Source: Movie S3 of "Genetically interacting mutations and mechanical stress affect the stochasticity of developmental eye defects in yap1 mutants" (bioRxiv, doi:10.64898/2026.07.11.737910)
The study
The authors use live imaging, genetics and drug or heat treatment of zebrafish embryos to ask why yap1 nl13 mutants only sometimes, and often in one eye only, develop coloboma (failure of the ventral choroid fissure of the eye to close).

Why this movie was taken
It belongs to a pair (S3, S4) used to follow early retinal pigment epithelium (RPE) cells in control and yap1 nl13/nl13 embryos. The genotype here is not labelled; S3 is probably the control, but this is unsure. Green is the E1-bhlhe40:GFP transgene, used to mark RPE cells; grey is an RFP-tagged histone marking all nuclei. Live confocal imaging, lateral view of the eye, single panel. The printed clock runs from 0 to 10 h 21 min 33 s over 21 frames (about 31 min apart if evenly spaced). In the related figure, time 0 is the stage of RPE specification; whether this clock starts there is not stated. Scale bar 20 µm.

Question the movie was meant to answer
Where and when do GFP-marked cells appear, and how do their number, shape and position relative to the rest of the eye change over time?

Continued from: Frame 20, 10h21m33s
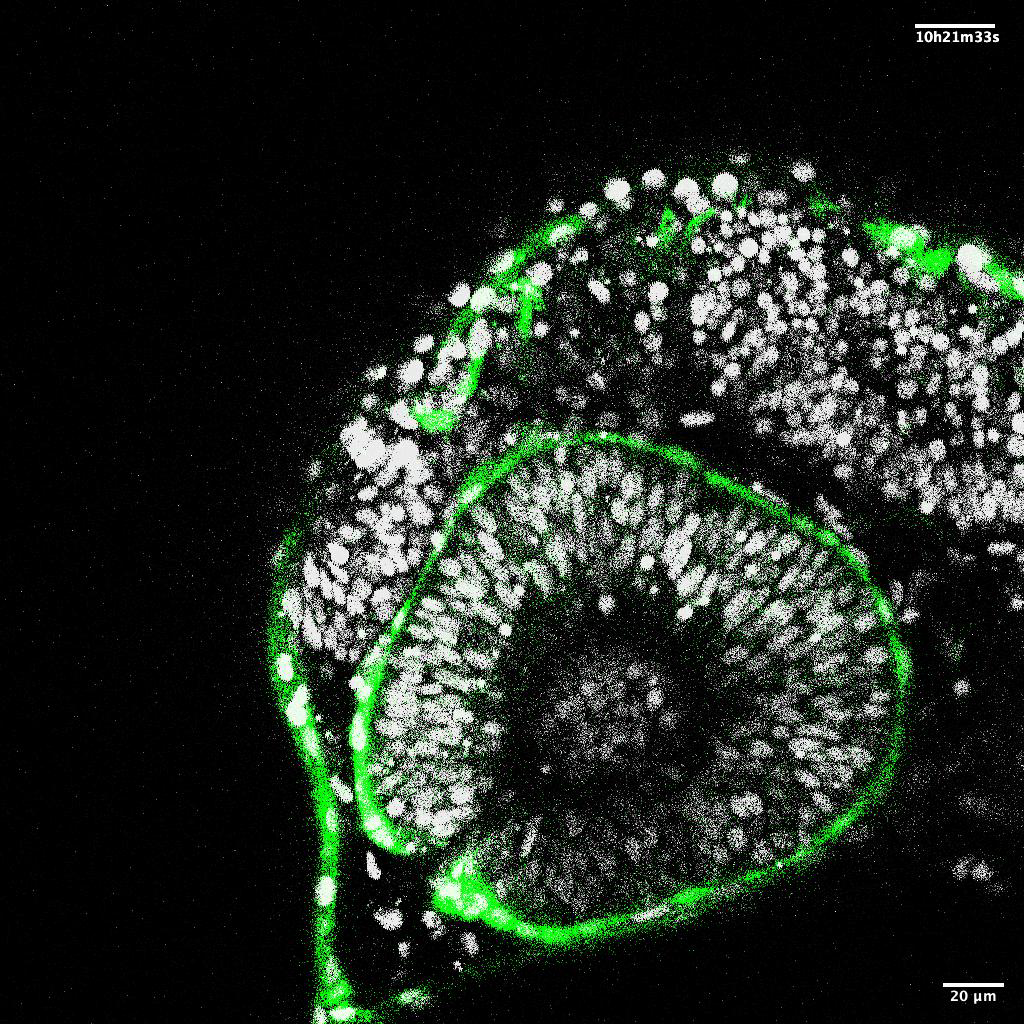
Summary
Retina and RPE arise from one neuroepithelium. RPE progenitors switch on bhlhe40, flatten and spread around the retina as it folds into a cup. At 0 h no RPE was recognisable. By about 1 h 38 min faint reporter signal marked the dorsal outer layer, and by 3 h 16 min it formed a distinct dorsal and posterior-shoulder domain about 10 µm thick dorsoposteriorly. By 4 h 54 min the layer had thinned to about 4 µm dorsally; the posterior side thinned to about 5 µm over the next two to three hours, as labelled cytoplasm extended ventrally. The posterior front entered the ventral margin by 6 h 32 min. A separate labelled patch had become clear at the future ventral lip by about 6 h, ahead of this front, and the stretch between them then filled in. Retinal nuclei meanwhile became elongated and radially aligned around a probable lens. By 8 h 10 min a probable choroid fissure was visible, with a crowded labelled cluster at its ventral lip. The anterior layer hooked around the opposite lip by 9 h 48 min. At 10 h 21 min labelled tissue enclosed the section except at this cleft, whose labelled tips lay about 4 µm apart without fusion. Flattening probably supplied much of the dorsal and posterior coverage; new reporter expression probably contributed at the ventral lip.

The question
The movie answers this partly. Place, timing and shape are fairly clear: GFP appears in the dorsal outer layer by about 1 h 38 min, is a thick band at 3 h 16 min, a mostly thin sheet reaching the ventral side at 6 h 32 min, and borders both probable fissure lips at 9 h 48 min and 10 h 21 min. Number is not answered. The labelled outline lengthens and takes in more nuclei, but one section without tracking cannot separate division, recruitment, late GFP detection and cells entering the plane. GFP outside the eye must be excluded, and labelled cells at the retinal margin may not all be RPE. With genotype unlabelled, no yap1 effect can be judged.

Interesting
1. Ventral labelling has two starts: the posterior RPE front and a patch at the ventral lip that lights up ahead of it and becomes a crowded cluster. This line is known to switch on in the ciliary margin a few hours after RPE onset, more strongly posteriorly than anteriorly [PMC8530511], which could explain both the cluster and the slimmer anterior hook. The order is clear in this section; the cells' identity is uncertain, as cells entering from another plane could look similar. Three-dimensional tracking with a membrane marker, plus ciliary-margin and RPE markers, would test this.

2. The posterior layer thins before the anterior one. Flattening may follow distance from the dorsoposterior origin, or the neighbouring tissue may restrain it. Confidence is moderate, because skin abuts the anterior layer and blurs its thickness. Measuring cell height and area in 3D, then locally ablating leading or neighbouring cells, could separate these.

3. Reporter signal also appears outside the eye: in probable crest cells, faint by about 1 h 38 min and clear by 2 h 43 min, and in a probable skin layer, clear by 5 h 27 min. Expression in crest is already reported for this line and matches native bhlhe40 mRNA [PMC8530511]; skin is not among the sites reported there. Labelling outside the eye is clear; cell identities are not. Crest (sox10) and skin (krt4) markers, with bhlhe40 in situ hybridisation, would test identity and whether the skin signal reflects native expression.

